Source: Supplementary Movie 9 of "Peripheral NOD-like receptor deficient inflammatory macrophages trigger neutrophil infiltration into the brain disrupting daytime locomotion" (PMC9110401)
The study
The authors use zebrafish larvae carrying a null mutation in nlrc3l, a NOD-like receptor gene. From earlier work these mutants are known to have inappropriately activated macrophages and no microglia. The authors ask how such immune disturbance relates to the brain and to everyday swimming.

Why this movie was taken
It is the baseline recording of a living 5 dpf nlrc3l-/- larva, without the transgene that restores nlrc3l in macrophages; other movies show a sibling control and rescued fish. Neutrophils are green (lyz:GFP). The grey background shows the head, probably by transmitted light (not stated). Single panel; confocal, 20x objective; each frame is a maximum projection of 25 slices through 125 µm, so depth is collapsed. One scan every 30 s for 15 min; the printed clock (bottom left) is minutes:seconds, 00:00 to 15:00. Some frames are repeats. Scale bar 50 µm. White arrows and words in the opening frame are the authors' annotations.

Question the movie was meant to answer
Where are neutrophils in the head of this mutant, and how does each behave over 15 minutes?

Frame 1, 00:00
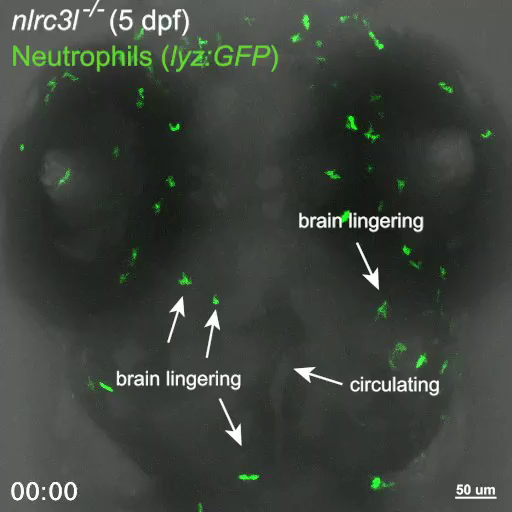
Neutrophils are fast-crawling first responders that travel in blood, leave vessels when inflammatory or damage signals call them, and otherwise patrol tissues such as skin. In healthy larvae, other work finds few of them in the brain, where microglia, the resident macrophages, do the surveillance. This nlrc3l mutant has no microglia and its macrophages are inappropriately activated, so the recording asks whether neutrophils enter or stay in the brain, and whether each one crawls, lingers or passes through in the blood.

At the outset, lyz:GFP neutrophils are already spread widely through the head. Dozens lie around the snout, over and beside the eyes and along the sides of the head, while the midline brain is nearly empty. The authors mark four as brain lingering: two behind one eye, one behind the other, and one near the back of the head. Their "circulating" arrow points at a midline site with no obvious cell yet, as expected if neutrophils there pass only briefly. Compact, elongated and ragged outlines suggest that many cells are crawling, but one time point cannot show behaviour. Because depth is collapsed, a cell over the brain could sit in brain tissue, a vessel, the meninges or the skin above.

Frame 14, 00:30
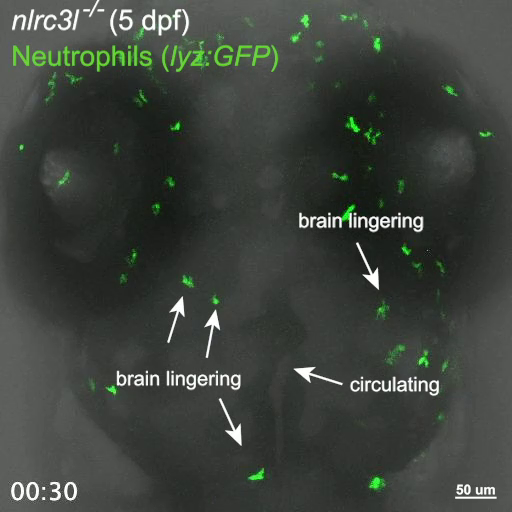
Many neutrophils are actively crawling, changing shape and moving short distances within 30 s. The marked cell at the back of the head goes from a flat bar to a wedge and its centre shifts roughly 10 µm toward the midline. A cell over one eye moves a similar distance, while another nearby stretches out. At the rear corner of the head, a thin, dimmer extension beside a bright neutrophil is drawn in; it could be that cell's own process or a dim neighbour sliding against it. Such cycles probably reflect actin pushing the front out while myosin contracts the rear, though a projection can also change a cell's outline when it tilts or moves in depth.

The three marked neutrophils behind the eyes stay close to their starting places. One shifts only a few micrometres, one barely changes, and the third reshapes on the spot. So "lingering" need not mean inactive, but 30 s is too short to establish residence. No neutrophil appears at the circulating site; a fast passage between scans could be missed.

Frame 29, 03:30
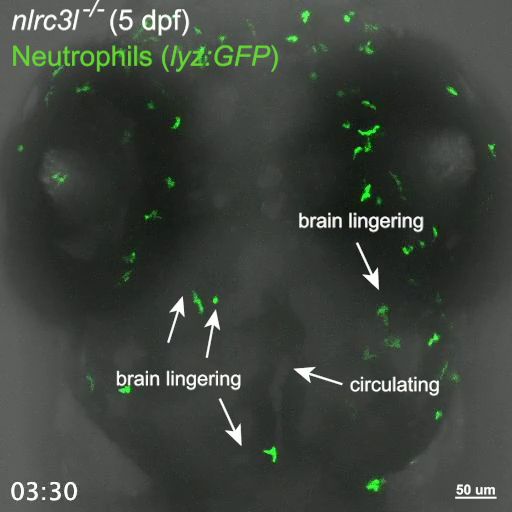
Neutrophils at the same head sites now show different behaviours: some crawl persistently, others stay put, and a few pass through too fast to follow. The marked cell at the back of the head moves steadily toward the midline and then forward, about 30 µm in 3 min. This speed of roughly 10 µm/min is typical of amoeboid crawling. Behind one eye, a marked neutrophil stretches out and crawls a similar distance backward and inward, approaching its compact neighbour, which stays in place. The marked cell behind the other eye only reshapes. "Lingering" therefore includes local patrolling.

At 02:30 a neutrophil appears at the midline between the eyes and is absent from the scans before and after; another flashes by at the rear of the head at 01:30. Both were probably carried in blood, although no vessels are labelled. The marked circulating site remains empty.

Over one eye, several neutrophils draw closer together, perhaps following a shared cue or path.

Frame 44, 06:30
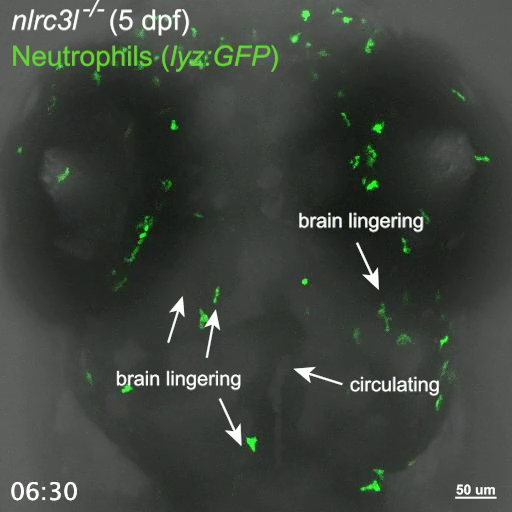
The neutrophil at the back of the head changes course. Having crawled toward the midline, it flattens, turns back the other way and then heads forward, netting nearly 30 µm in 3 min. That suggests local searching, with its front repeatedly rebuilt, rather than migration to one strong attractant.

Behind one eye, the marked pair swap shapes: the stretched cell crawls about 20 µm backward and compacts, while its once-compact neighbour extends a thin process without moving far. The cell behind the other eye elongates in place. All four remain at the 6.5 min mark, strengthening the case for lingering, though not proving they are inside brain tissue.

Near the first pair's eye, short streaks appear medially at 06:00. By 06:30 most are gone and a round neutrophil has appeared near the midline. Both suggest blood-borne cells. Along that eye's rear-inner margin, bright signal joins the local neutrophils at 06:00, and by 06:30 its brightest part lies farther back, in a beaded line. This may be several neutrophils sharing a path or a moving one caught at successive depths.

At the rear corner of the head, a dim neutrophil draws away from its bright neighbour, so what looked like one cell was at least two.

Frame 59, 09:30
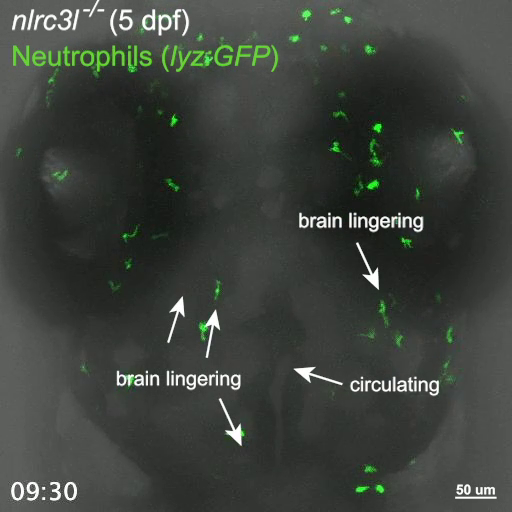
A neutrophil now passes through the authors' "circulating" site. Three aligned fragments appear there at 07:00, absent 30 s earlier and gone 30 s later. They are probably one blood-borne cell captured at successive depths as it moved during the scan, though several cells in a row could look the same. The round midline cell also vanishes by 07:00. The extra signal along the first pair's eye, present in both the 06:00 and 06:30 scans, is gone by 07:00 too, leaving dimmer local neutrophils. Lasting two scans, it was either a slower passer or successive cells.

The marked cells remain on a different timescale. The one at the back of the head crawls about 20 µm away from the midline, past the side-to-side position where it began, and is now partly hidden by its arrow. Behind one eye, one neutrophil mostly reshapes while its neighbour shifts 10–15 µm backward. The cell behind the other eye reshapes in place. Over that eye, a neutrophil leaves the cluster and branches, weakening the idea of sustained convergence on a shared cue.

At the rear corner of the head, the clump has come apart into three separate neutrophils, so local cells disperse as well as gather.

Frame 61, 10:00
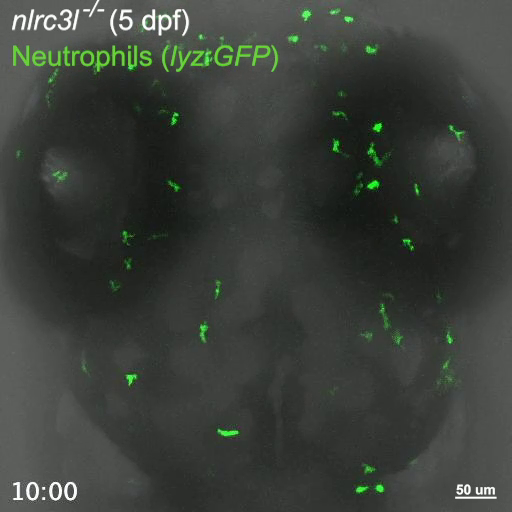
The neutrophil at the back of the head is still crawling away from the midline. With the annotations gone, it is a flat bar about 25 µm long, and its centre seems to have moved several micrometres, though the arrow hid part of it before. Drawn-out along its path, it is probably polarised, with a protruding front and a trailing rear.

The other three marked neutrophils behind the eyes hold their places with only slight reshaping, so all four have now stayed for 10 min. The circulating site is empty again, as expected if cells pass there only in blood. Cells that seem new beside one eye and on the side of the head were probably just covered by labels.

Over the eyes, neutrophils remodel faster: one draws in a long process and rounds up. In the cluster, a dim arm now reaches out beside a brighter neutrophil, making a V; this is either one cell spreading or two overlapping cells starting to part.

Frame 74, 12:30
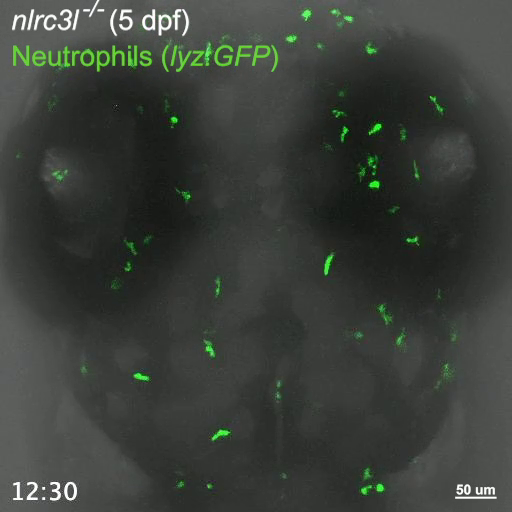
Neutrophils pass through the head in quick succession, probably in blood, while the resident ones keep crawling. A round cell sits near the midline between the eyes at 11:00. At 11:30 a thin arc lies in front of the marked pair and another round cell beside that eye's inner margin. Each is gone 30 s later, and no passage is evident at 10:30 or 12:00, so traffic comes in bursts. At 12:30 a smooth, curved rod appears medially behind one eye, with aligned fragments at the rear midline and spots at the back of the head. The curved shapes suggest cells confined to vessels, probably drawn out by motion during the scan; whether the rod moves on is still open.

All four marked neutrophils remain. In the pair, one stretches backward, then draws up its rear, netting about 20 µm; its neighbour stays put. The cell at the back of the head contracts and re-extends, gaining only about 10 µm. Beside one lens, a neutrophil crawls steadily forward and inward about 40 µm.

Over that eye, the arms of the V part: the dim one is a separate neutrophil that crawls outward and forward, about 30 µm between 10:30 and 11:30.

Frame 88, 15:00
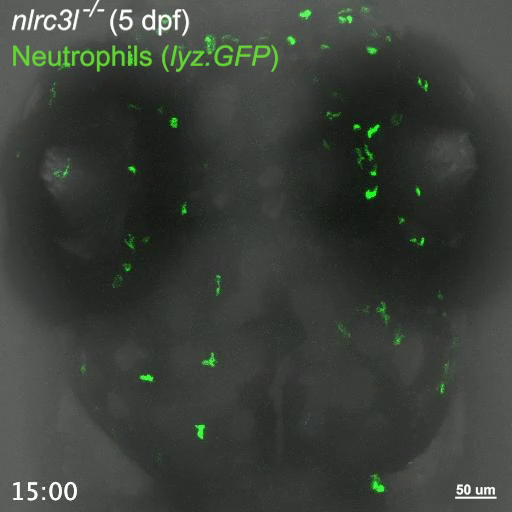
By the end, the contrast holds: some neutrophils vanish between scans, probably carried in blood, while local neutrophils stay and crawl. The curved rod behind one eye, the rear-midline fragments and two spots at the back of the head are all gone by 13:00, settling the rod as a transient, probably in a vessel. One faint streak lies between the eyes at 13:00, then the midline stays quiet, so traffic is intermittent. A compact cell over one eye appears only in the last scan, so its type is open.

All four marked neutrophils have stayed for 15 min. The one at the back of the head crawls about 25 µm away from the midline, mostly by 14:00, then turns into an upright wedge. In the pair, one cell moves about 15 µm backward and branches, probably testing new fronts, while its neighbour and the cell behind the other eye barely move.

Beside one lens, two neutrophils crawl about 30 and 20 µm in roughly opposite directions, arguing against one shared attractant. At the rear corner of the head, the three separated neutrophils draw together again by 14:00, so grouping there is reversible. Whether the lingering cells are inside brain tissue remains unproven.

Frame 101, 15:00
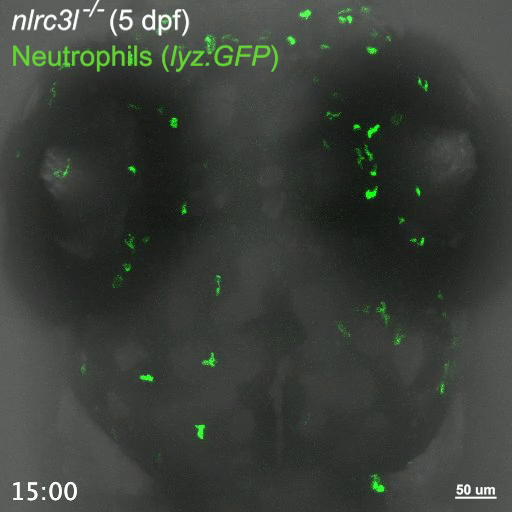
The neutrophils show no new behaviour here, because the clock stays at 15:00 and the last scan is simply repeated. Even the cells that had been crawling fastest, such as the wedge-shaped one at the back of the head and the pair beside one lens, keep exactly the same outlines, so this stillness does not mean that they have stopped. For the same reason, the compact cell that appeared over one eye in the last scan cannot be classed as resident or passing.

The 15 min record therefore supports two populations in this mutant's head: neutrophils that stay and reshape or crawl locally, and others that pass between scans, probably in blood. It cannot show what holds the lingering cells there. Missing microglia or signals from activated macrophages are possible causes, but testing them needs the sibling and macrophage-rescued larvae.

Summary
Neutrophils carrying lyz:GFP are spread widely through this mutant's head and behave in two ways. Local cells stay visible from scan to scan while they crawl or reshape, probably by pushing out an actin-rich front and contracting the rear. Others appear in one scan and are gone 30 s later, probably because blood carries them.

All four cells marked as brain lingering remain from 00:00 to 15:00, but they differ in how far they move. One behind an eye travels backward about 100 µm overall, while its neighbour shifts only about 20 µm. The cell behind the other eye reshapes in place. The cell at the back of the head first crawls toward the midline, turns back between 03:30 and 06:30, and ends about 80 µm from its start, farther from the midline.

Brief passages come in bursts: the midline at 02:30, several places at 06:00–07:00 including the marked circulating site at 07:00, and again at 11:00–12:30, including a curved rod gone by 13:00. Traffic then looks quieter. Local groups also change: at the rear corner of the head, a clump separates into three neutrophils by 09:30 and rejoins by 14:00. Neutrophils around the eyes and snout remain numerous throughout.

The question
The movie answers this partly. Neutrophils lie mostly around the snout, over and beside the eyes, and along the sides and back of the head, with a few over the brain (00:00, 15:00). Behaviour is clear for the four marked cells: all stay 15 min, two crawling far and two remaining nearly in place (00:00, 03:30, 09:30, 12:30, 15:00). Transient cells are best shown at 07:00, 11:30 and 12:30, compared with the scans 30 s before and after. In the companion recordings, the sibling shows no neutrophils over the central brain behind the eyes, and the macrophage-rescued larva shows no lingering cell there, only a dashed arc at 10:00 lasting one scan. This fits macrophage nlrc3l limiting lingering rather than abolishing passage, but it is one fish each. Scans every 30 s cannot follow each fast cell, and crowded cells over the eyes lose their identities. With depth collapsed and no vessel or brain marker, location inside brain tissue remains unproven.

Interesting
1. "Lingering" neutrophils range from nearly stationary to long-range crawlers. This could reflect different surroundings, such as vessel wall, meninges or brain tissue, or different activation states; other work finds weak inflammatory gene expression in some nlrc3l mutant neutrophils (PMC12886890). The difference in movement is clear, but its cause is a guess. Tracking in 3D with vessel and neuron markers, over hours, would test it.

2. Aligned fragments appear along the rear midline at 07:00 and again, on nearly the same line, at 12:30. They probably mark repeated passage through one midline vessel, with a moving cell caught at successive depths. I am moderately sure; several cells in a row could look similar. Fast single-plane imaging with a labelled endothelium would show it.

3. Neutrophils remain grouped over the inner part of one eye, although individuals join, leave and crawl in different directions. This could be a local adhesive niche or a weak inflammatory signal, but overlapping depths could create the grouping, so confidence is low. The sibling and rescued larvae also have some neutrophils over the eyes, so presence there is not special to the mutant. Comparing both eyes across many mutants, siblings and macrophage-rescued larvae, with macrophages also labelled, would test whether the grouping recurs and depends on them.

